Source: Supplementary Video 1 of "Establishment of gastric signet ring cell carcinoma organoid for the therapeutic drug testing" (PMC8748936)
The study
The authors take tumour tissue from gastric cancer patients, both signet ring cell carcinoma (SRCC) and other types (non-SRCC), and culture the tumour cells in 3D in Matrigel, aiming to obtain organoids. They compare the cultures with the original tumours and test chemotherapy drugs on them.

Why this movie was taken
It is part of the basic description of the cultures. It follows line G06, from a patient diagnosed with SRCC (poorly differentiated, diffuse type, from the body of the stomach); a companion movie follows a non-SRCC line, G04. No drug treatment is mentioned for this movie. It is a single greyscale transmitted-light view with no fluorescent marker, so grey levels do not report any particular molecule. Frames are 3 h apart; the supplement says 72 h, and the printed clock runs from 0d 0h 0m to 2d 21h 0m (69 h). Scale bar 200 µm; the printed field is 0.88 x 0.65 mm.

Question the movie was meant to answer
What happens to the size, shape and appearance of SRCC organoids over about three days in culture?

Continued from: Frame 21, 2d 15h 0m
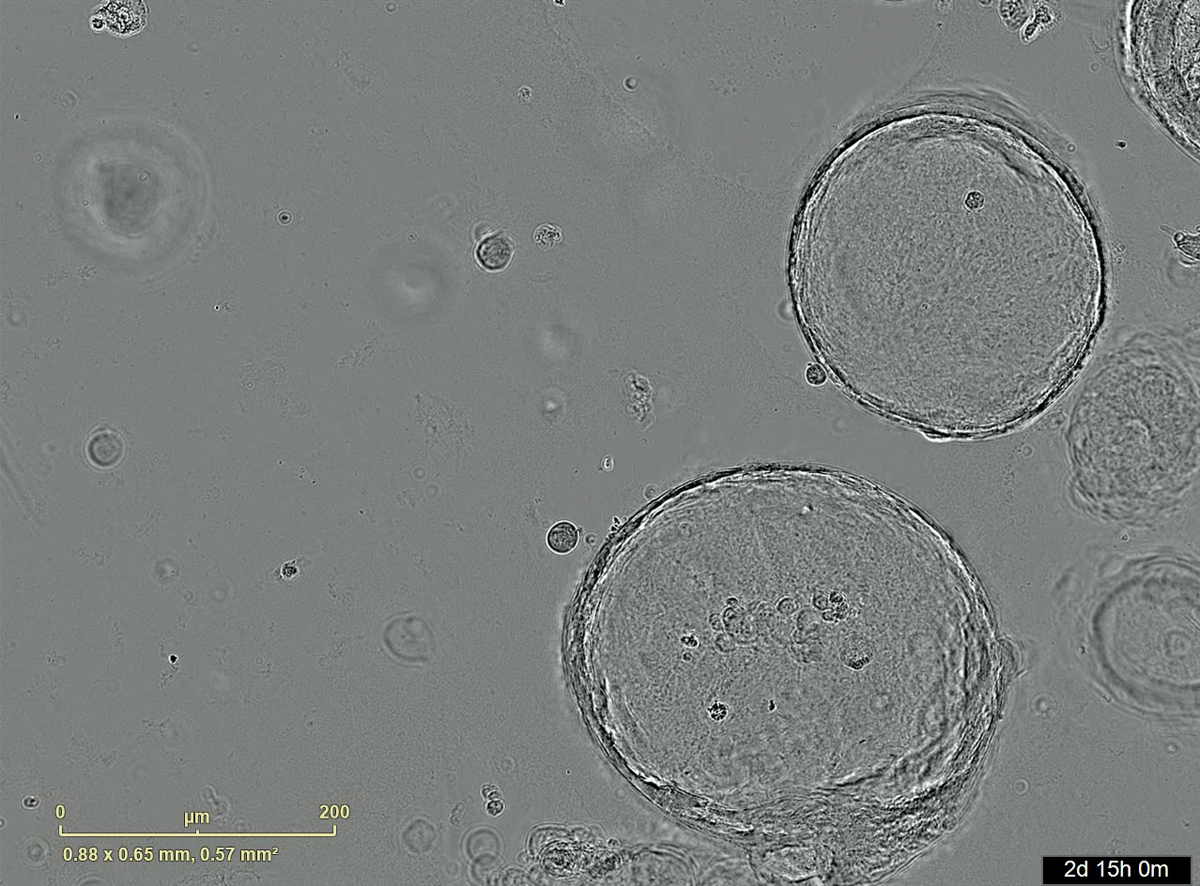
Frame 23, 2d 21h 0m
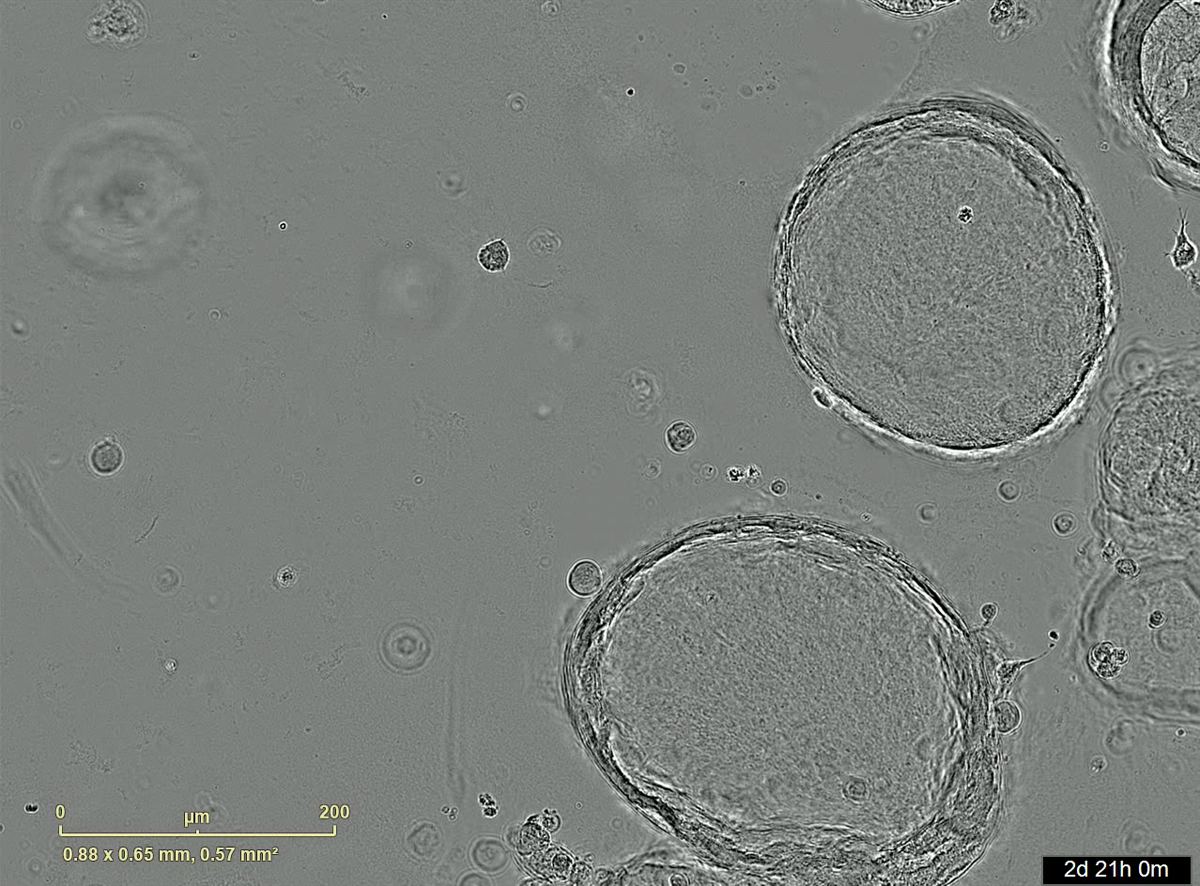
The biggest cyst has probably breached and partly deflated, the third such event but the first to leave a large lumen. It swells slightly until 18h (about 333 µm wide). By 21h it is roughly 15 µm narrower, its upper wall has recoiled by about 25 µm relative to the surrounding gel, its rim is thicker and layered, and nearly all its trapped bodies have gone. New granular clumps and small round bodies lie in the gel around it, as expected if escaping fluid carried shed cells out. A focus or depth shift could hide some bodies, but would not explain the recoil or the new material; the breach itself is not visible. In pancreatic organoids, loosening the epithelial barrier is likewise enough to shrink a lumen (PMC12807866), so a leak without a tear is also possible, although it would not release cells. A round cell beside the recoiling wall moves with it by about 25 µm, so gel or adhesion probably couples them.

The formerly two-lobed cyst stays sealed, widening from about 230 to 248 µm with its body still inside.

A branched cell now extends from the biggest cyst's right flank, origin unclear. The isolated cell shows a few short spikes. Over 69 h, G06 organoids therefore hollow, fuse and swell, and some of them rupture.

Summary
G06 cells form cohesive epithelia that probably seal, secrete fluid or mucin inward and inflate, while shedding dying cells into their lumens. By 0d 12h, cell-packed organoids had hollowed into chambers; by 0d 21h, merging chambers had made the formerly two-lobed organoid almost a simple cyst. It stayed sealed, growing from about 125 to 248 µm wide. The largest organoid widened from about 120 to 333 µm by 2d 18h, absorbing one neighbour into its wall (1d 12h–2d 3h) and apparently a second small cyst (2d 9h–2d 15h); no lumens visibly joined across these fusions. Filling was fairly steady: the apparent pause around 1d 12h–1d 18h coincides with a focus shift.

Rupture opposed filling. The probable burst at 1d 0h left compact, finely compartmented tissue, one at 1d 21h shrank an organoid that was already multichambered, and one at 2d 21h only partly deflated the largest cyst. No breach was seen directly, and no burst organoid regained a large lumen. Many isolated cells changed little, and spindle or branched cells, origin unknown, moved or extended through the gel.

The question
Successful organoids enlarged, rounded and became clear cysts with mostly thin walls, but this was not uniform. Comparing 0d 0h with 0d 21h shows packed, lobed tissue becoming hollow; 1d 12h and 2d 0h show fusion and continued swelling, and 2d 21h shows partial deflation. Other organoids collapsed into granular or rosette-like masses (1d 12h), and several small round bodies stayed near 25–35 µm. The companion non-SRCC line, G04, does much the same: a packed organoid about 130 µm wide hollows, merges its chambers and reaches roughly 330 µm with bodies trapped inside. This growth pattern is therefore not a signature of SRCC. Clear expulsion of a large lumen was seen only in G06, but two fields cannot show that rupture differs between lines. The movie answers clearly for these individual organoids, but only partly for SRCC organoids generally: it is one field of one line, with drift and focus changes. Size reports lumen volume more than cell number, and signet ring morphology cannot be confirmed here.

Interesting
First, a diffuse-type line makes cohesive cysts with apparently sealed walls, much like the non-SRCC line. Adhesion may be retained or regained in Matrigel, gel culture may favour the cohesive minority, or the cysts may be non-malignant gastric epithelium carried over from the tissue. A review notes that matrix domes favour cystic clusters over poorly cohesive cells, that signet ring tumours are established less often, and that normal epithelium can contaminate such cultures (PMC13685995). The morphology is certain; its cause is not. Genotype single cysts against the tumour, and stain E-cadherin, ZO-1 and mucins.

Second, probable bursts occurred at very different sizes, roughly 120 to over 300 µm, so size alone may not set failure; wall thickness, junctions or local cell death might. The first burst organoid then held many small compartments, which fits pancreatic organoids, where raising epithelial permeability collapses round lumens and favours complex ones (PMC12807866). I am fairly confident of rupture, not of the trigger. Load lumens with fluorescent dextran, image junctions in 3D, and slow filling with a CFTR inhibitor or speed it with forskolin.

Third, a solid round body about 35 µm across near the small neighbour apparently became a thick-walled cyst of about 50 µm by 1d 12h, whereas similar bodies did not hollow. This may reflect cyst-initiating capacity, but refocusing and starting cell number are uncertain. Track sorted, nuclear-labelled single cells.

